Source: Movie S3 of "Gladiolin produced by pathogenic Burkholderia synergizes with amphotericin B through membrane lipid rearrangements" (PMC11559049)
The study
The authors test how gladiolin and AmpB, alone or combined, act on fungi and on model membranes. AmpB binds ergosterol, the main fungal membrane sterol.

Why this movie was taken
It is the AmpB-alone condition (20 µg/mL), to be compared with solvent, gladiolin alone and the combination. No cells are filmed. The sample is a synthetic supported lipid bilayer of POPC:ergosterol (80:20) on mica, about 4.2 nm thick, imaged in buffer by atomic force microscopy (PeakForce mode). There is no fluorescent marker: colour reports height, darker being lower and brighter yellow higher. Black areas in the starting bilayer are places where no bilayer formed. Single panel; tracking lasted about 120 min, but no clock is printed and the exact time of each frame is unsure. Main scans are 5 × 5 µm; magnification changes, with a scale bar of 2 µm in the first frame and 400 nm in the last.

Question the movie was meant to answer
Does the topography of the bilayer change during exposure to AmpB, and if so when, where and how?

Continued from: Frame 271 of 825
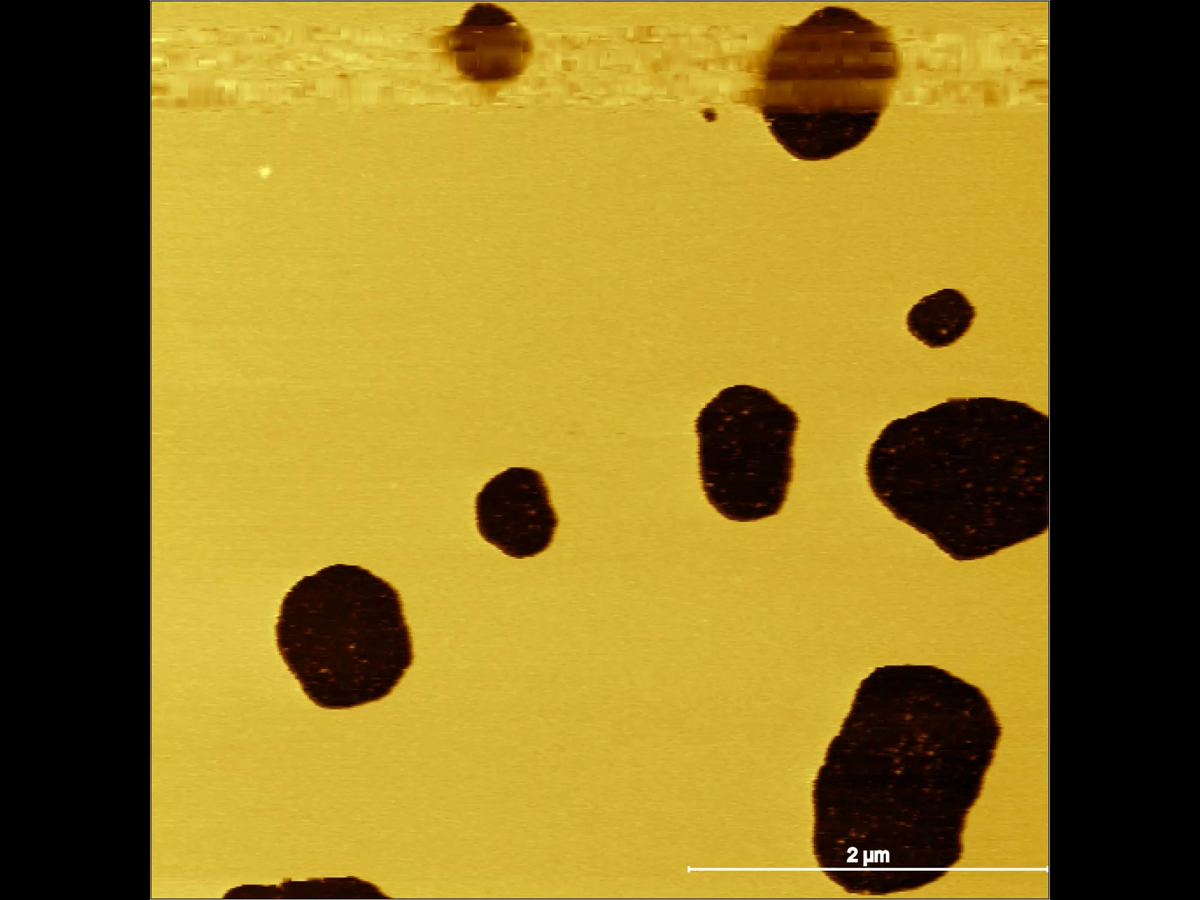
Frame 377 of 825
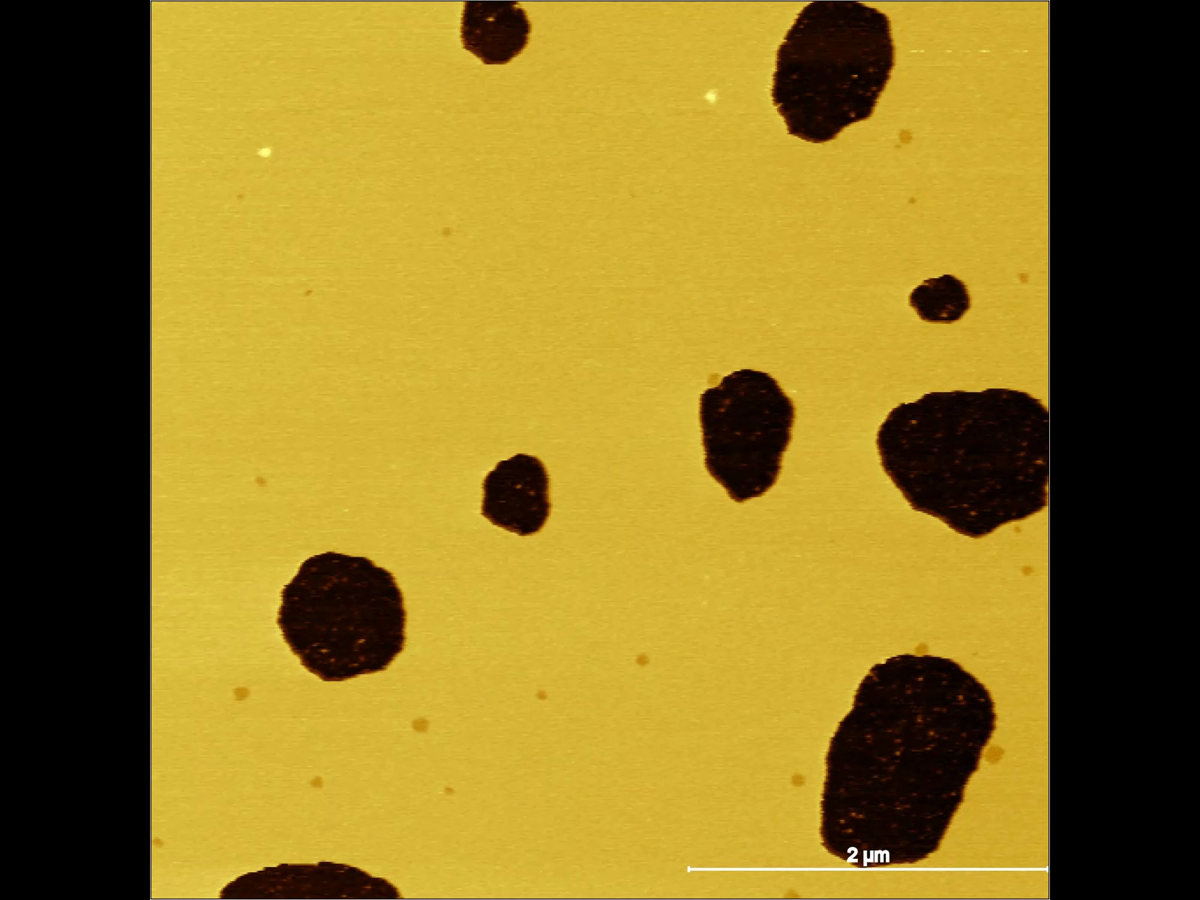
The bilayer now begins to reorganise: it spreads into its gaps, then develops shallow depressions. First the narrowing pinhole closes between two scans, leaving a raised deposit exactly at its site. AmpB cannot be assumed there, because in the solvent control a pinhole is replaced by a similar raised spot.

From about that scan the rims advance, and by the end of the interval the gaps have lost roughly 15–25% of their area while their spacing barely changes, which rules out a scale artefact. The solvent control's gaps also shrink, but mostly early and then level off; here the inward movement starts late and speeds up. Inserted AmpB probably adds membrane area, and neutron work on POPC–ergosterol bilayers found AmpB insertion removing the water of pre-existing defects (PMC7762259). Gladiolin alone also shrinks the gaps, so spreading is not specific to AmpB.

A first depression appears near an upper gap one scan before the end; in the latest scan there are about 18, roughly 40–100 nm across, mostly in continuous bilayer. Their height reads between bilayer and mica, so they look like thinned membrane rather than holes. They are absent with solvent or gladiolin alone, which ties them to AmpB. AmpB-rich or ergosterol-depleted domains are both possible.

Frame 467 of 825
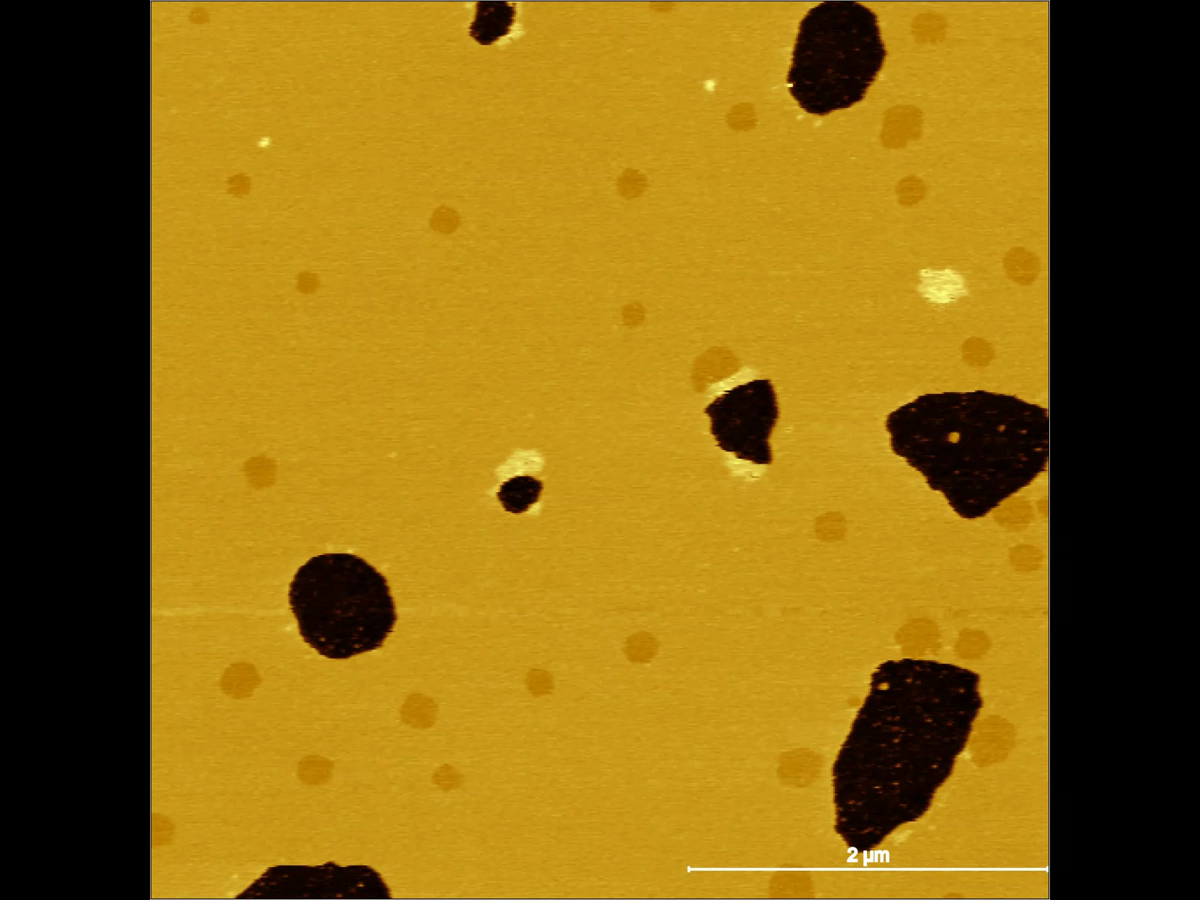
The AmpB-treated bilayer is separating into distinct phases. The shallow depressions grow in place, their median diameter rising from about 65 to 180 nm by a near-constant 15–20 nm per scan. About ten more appear within the first scans and then almost none, so nucleation was a short burst. Steady widening suggests exchange at the boundary, or a steady supply of AmpB or loss of ergosterol, sets the pace.

Their height needs care. In one scan, a band of unstable tip tracking shows several of the same domains as raised bumps, and they read as depressions again in the next scan. They must therefore interact with the tip differently from the surrounding sheet, being perhaps softer or more repulsive, and part of their apparent depth may be mechanical.

The membrane also keeps spreading. The round gap loses about a third of its area, while several rims become angular. Late in the interval, the small gap above the large right-hand gap is replaced between two scans by raised material of almost the same area, and similar patches fill parts of three shrinking gaps. AmpB–sterol–lipid material may assemble on the enclosed mica, or bilayer may ride over trapped material. A new raised spot also appears on the mica of the large right-hand gap.

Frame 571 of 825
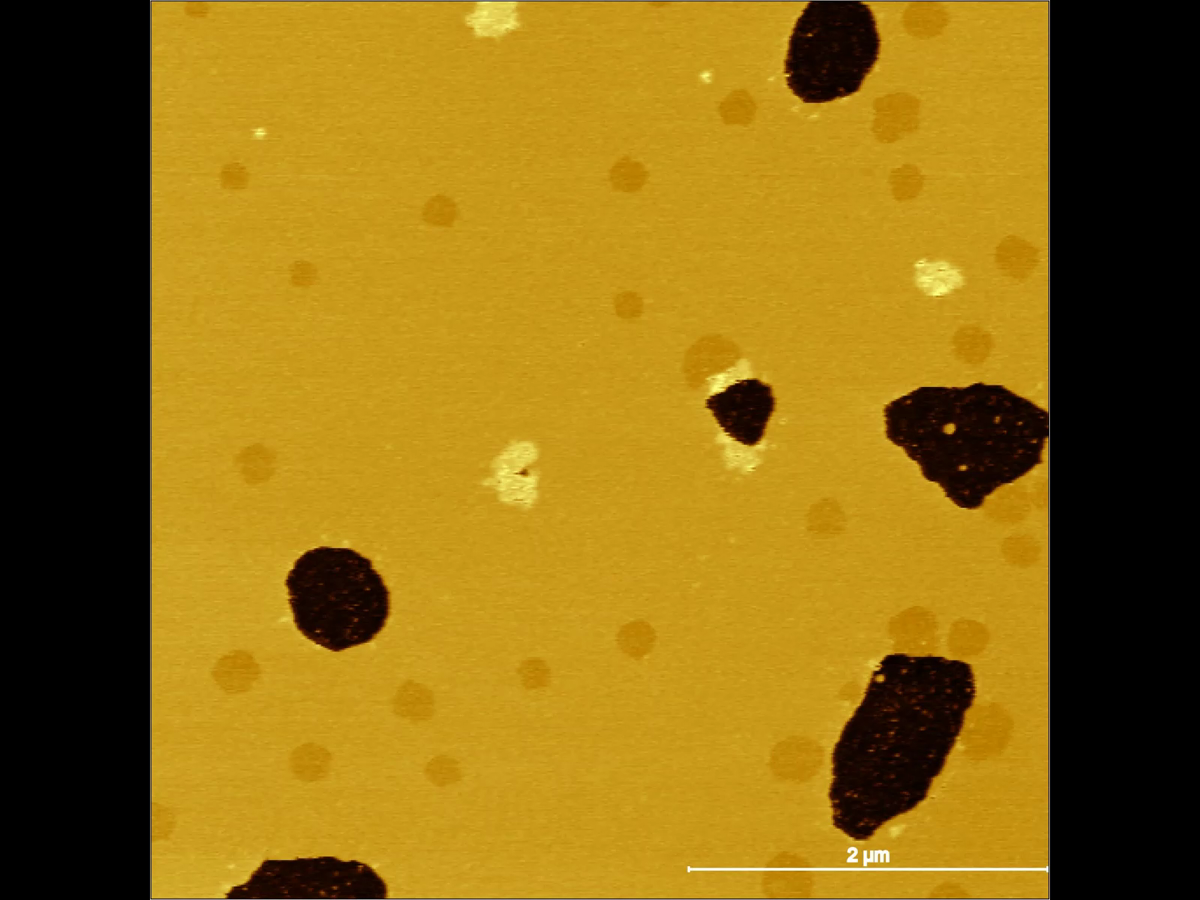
The AmpB-treated bilayer is still sealing its smallest gaps with raised material, and its shallow domains are still growing. The small gap at the upper edge is filled first. The one left of the central gap shrinks from about 220 nm to a pore of a few tens of nanometres, and the central gap loses about a third of its area to the same kind of infill. These patches stay irregular and do not flatten into the surrounding membrane, so they are probably not ordinary fluid bilayer. An AmpB–lipid assembly, or membrane resting on trapped aggregates, remains possible. Larger gaps shrink by only 5–10%.

The depressions hold their positions while their median diameter rises from about 180 to 215 nm, adding roughly a third to the area they cover. That is the same pace per scan as before, so whatever AmpB or ergosterol exchange feeds them has not run down. Few new ones appear, and neighbours beside gaps begin to touch.

Only two new wide scans fall in this interval; the rest is the last scan held still, so the movie shows no plateau.

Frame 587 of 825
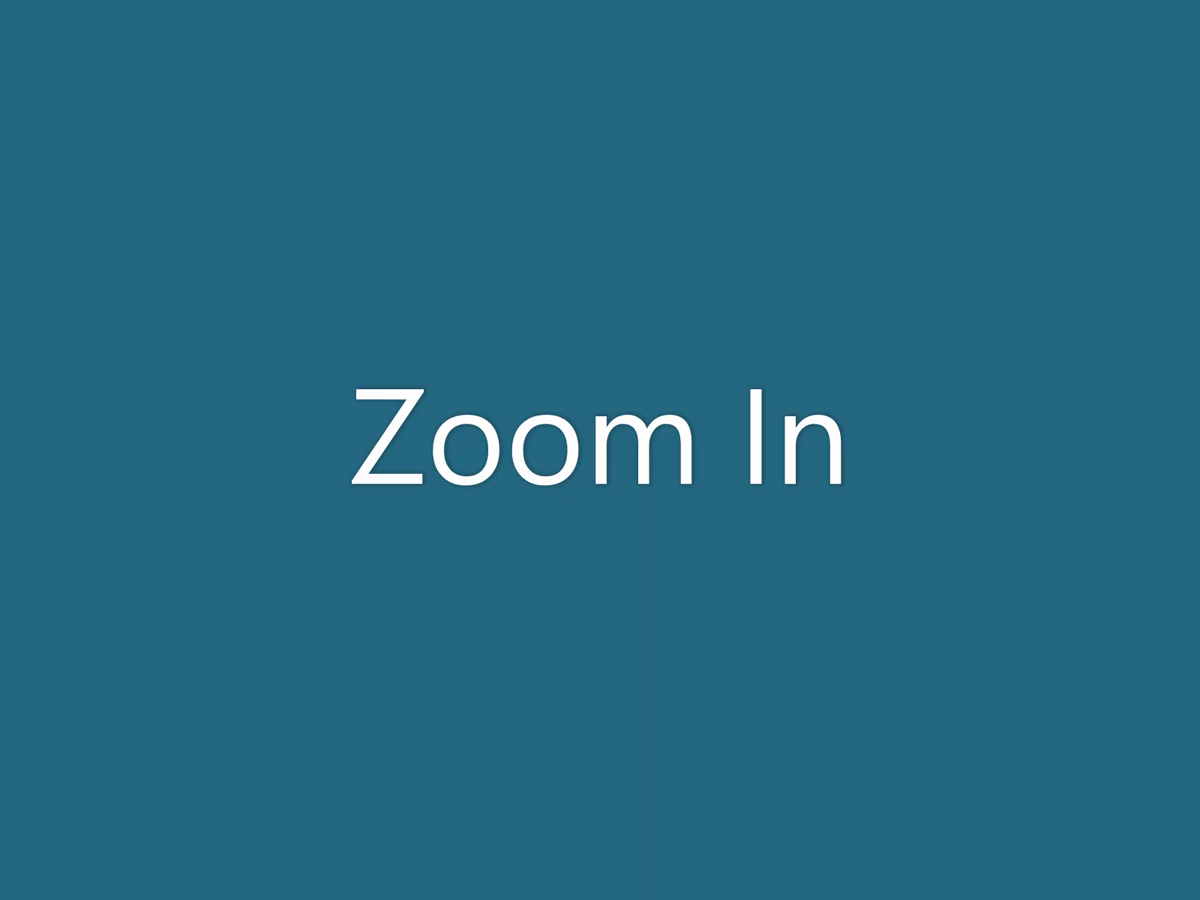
The AmpB-treated bilayer shows no further change: its last wide scan is simply held before a "Zoom In" card, so this interval adds no evidence for a plateau. The membrane is left with shallow round domains scattered through the continuous sheet and clustered beside some gaps, raised material where small gaps closed, and large gaps still open to mica.

Closer scans could help separate the remaining explanations. A sharp, even step around each domain would support a distinct thinner lipid phase, probably altered by AmpB binding or ergosterol loss, whereas a rough or pitted floor would suggest drug assemblies or local lipid loss. Texture in the raised infill may likewise show whether it is an aggregate or membrane over trapped material. Height still cannot identify AmpB or ergosterol, and single channels may remain unresolved. The card does not say whether the close-ups continue in time or revisit earlier moments, so their order relative to these scans is uncertain.

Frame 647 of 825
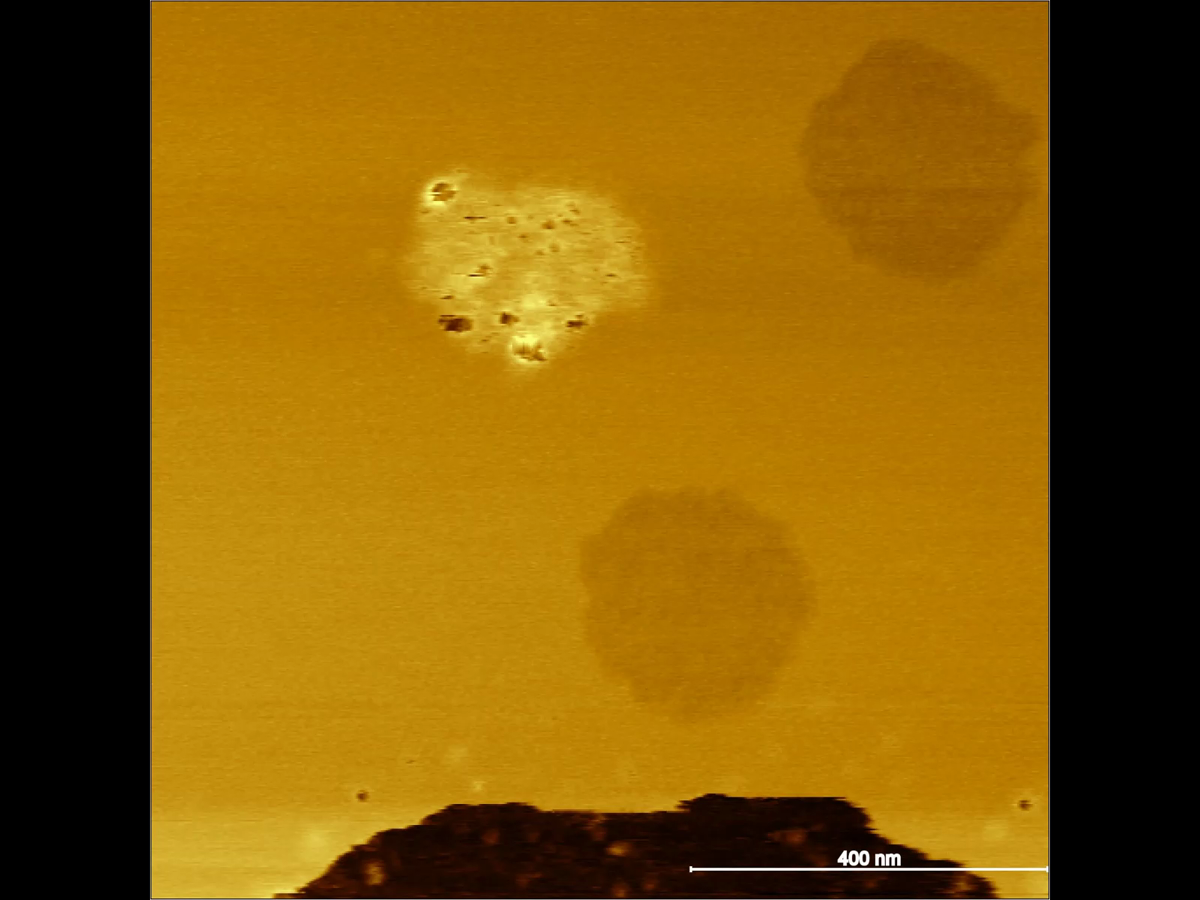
The close view shows that AmpB treatment leaves a membrane in several states rather than one evenly altered sheet. The layout matches the small gap that was filled with raised material, with the upper rim of the large right-hand gap below. The two depressed domains measure about 255–270 nm here against 215–235 nm in the last wide scan, so this view is probably later and growth went on, though finer sampling may add a little. Their floors are continuous and nearly even, which argues against clusters of holes. Height cannot separate AmpB-rich from ergosterol-depleted lipid, and the apparent depth may be partly mechanical. Their outlines are finely scalloped, so the edge is probably stiff, or its line tension low.

The raised patch is different material. It is about 270 by 230 nm, close to the gap it replaced, and peppered with pits up to roughly 35 nm, some ringed by higher rims. This favours an imperfectly packed AmpB–sterol–lipid assembly over a smooth bilayer riding on trapped water, although tip damage could add pits.

Two isolated pits, about 10 nm wide, lie in the sheet near the gap. Pores near 15 nm were seen by AFM in phosphatidylcholine–ergosterol monolayers given AmpB (PMC11089563), so these could be related, but their depth and time of origin are unclear.

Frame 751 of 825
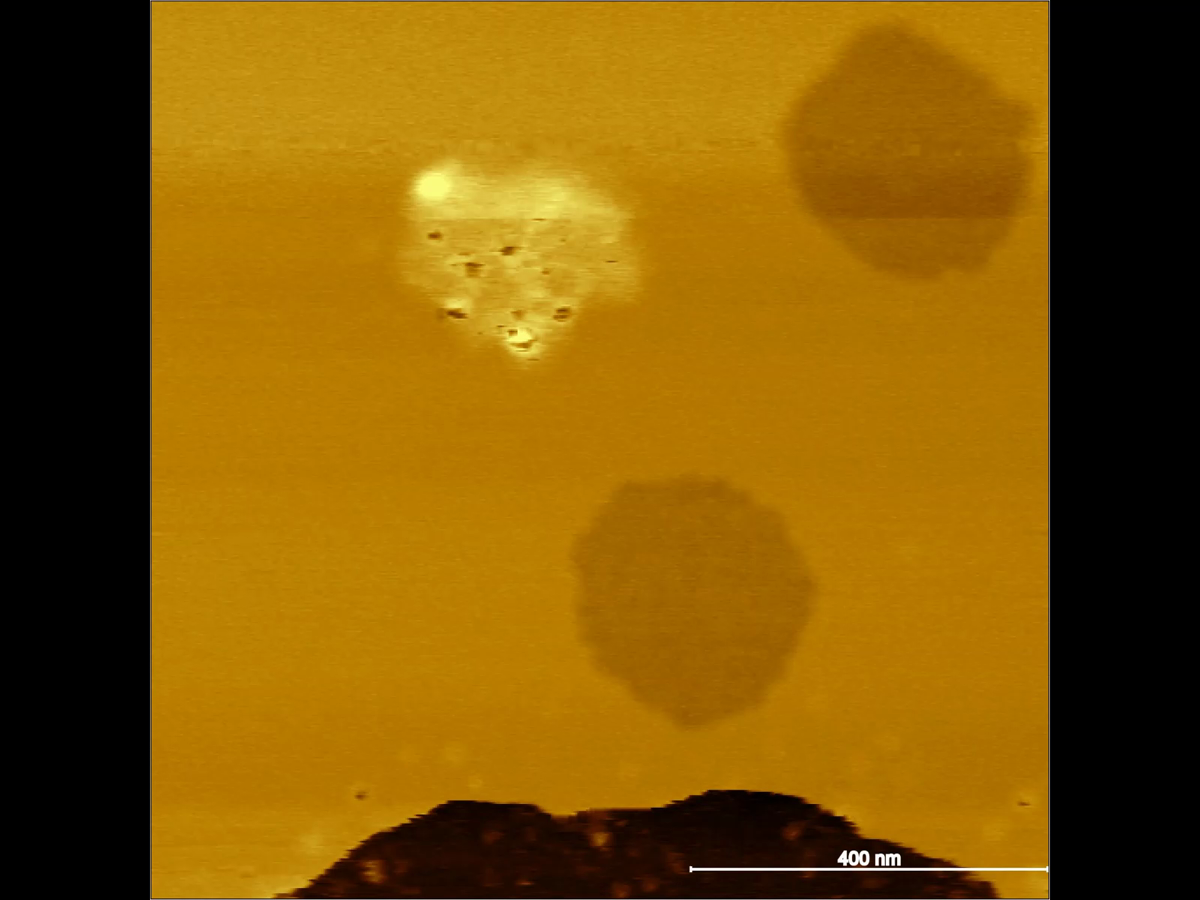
The AmpB-altered domains appear to be expanding slowly, assuming this second close scan is later. Both depressed domains gain about 5% in diameter, roughly a tenth in area, while nearby landmarks move by only a nanometre or two, so this is more than drift-related stretch. Their new outlines are less finely scalloped, with a few broad corners. AmpB or ergosterol is therefore probably still crossing their boundaries. Their stronger contrast might reflect further thinning, but could be rescaling or a change in tip contact.

The nearby gap's stepped rim becomes two rounded lobes, so its edge lipid remains mobile, or the tip now tracks it better.

The raised patch keeps its place but rearranges its pits, and the pit at its corner becomes a raised bump. Its upper third now looks smooth above one scan line that also crosses the neighbouring domain, suggesting a change in tip force. This weakens my reading of the pits as packing defects: the material is probably soft, and the tip may press some of them in. The two pits in the sheet persist but look fainter.

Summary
POPC and ergosterol form a two-leaflet sheet on mica, a minimal model of the fungal membrane in which AmpB can bind sterol. Before the AmpB card (frame 77) the sheet is flat, but loose material already changes: an isolated patch shrinks, and specks on mica and one deposit on the sheet are present from the first scan. From frames 121 to 271 the continuous surface shows no resolved response, and the patch goes on shrinking at its pre-drug rate until it vanishes. Around frame 331 the pinhole is replaced by a raised spot and the sheet starts spreading into its gaps. The first shallow depression appears at frame 361 and about 18 by 377. Their median diameter rises steadily from about 65 nm to 215 nm by frame 497, the last wide scan, which is then held. By then the round gap has lost about 45% of its area since frame 271, and raised material fills the smallest gaps. Close-ups (647, 751) show domain floors without holes, further growth, and a pitted raised patch. AmpB insertion, sterol binding or sterol withdrawal could drive this; height cannot choose among them.

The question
Yes, the topography changes, after a visible delay, between frames 331 and 377. It takes three forms: shallow round domains, mostly in continuous membrane; inward spreading of rims; and raised infill where gaps close. The membrane is remodelled without general dissolution. No clock is printed, but if the roughly 26 wide scans after the card span most of the 120 min at even spacing, domains first appear some 60–80 min after the drug.

The controls separate these forms. Shallow domains are absent with solvent or gladiolin alone, and appear with gladiolin plus AmpB, so they need AmpB. Gap shrinkage is not specific: it occurs modestly in solvent and strongly in gladiolin. A raised spot replacing a pinhole also occurs in solvent; broad infill of whole gaps does not. Nanometre-scale channels would be missed.

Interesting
First, domains nucleate in a short burst after a long quiet period, then widen by a near-constant 15–20 nm per scan with no plateau. This suggests that bound AmpB or sterol loss must pass a threshold, after which boundary exchange or steady supply limits growth. I am confident in the pattern, less in the cause. Varying AmpB dose and ergosterol content, with timed scans, would test it.

Second, several domains read as raised, not sunken, inside one band of disturbed tracking (frame 391). Their depth may be partly mechanical, so "thinner membrane" is not proven. Neutron work found ergosterol extraction and AmpB insertion in POPC bilayers without much thickness change (PMC7762259). Force mapping, and scans at several tip forces, would decide.

Third, raised material replaces a gap of nearly the same area between two scans (frames 437 and 451). Its shifting pits suggest softness, so it may be an AmpB–sterol–lipid assembly on the enclosed mica, or membrane over trapped material. The location is clear; the composition is a guess. AmpB's intrinsic fluorescence or infrared AFM could test it, and a sterol-free bilayer would show whether ergosterol is required.

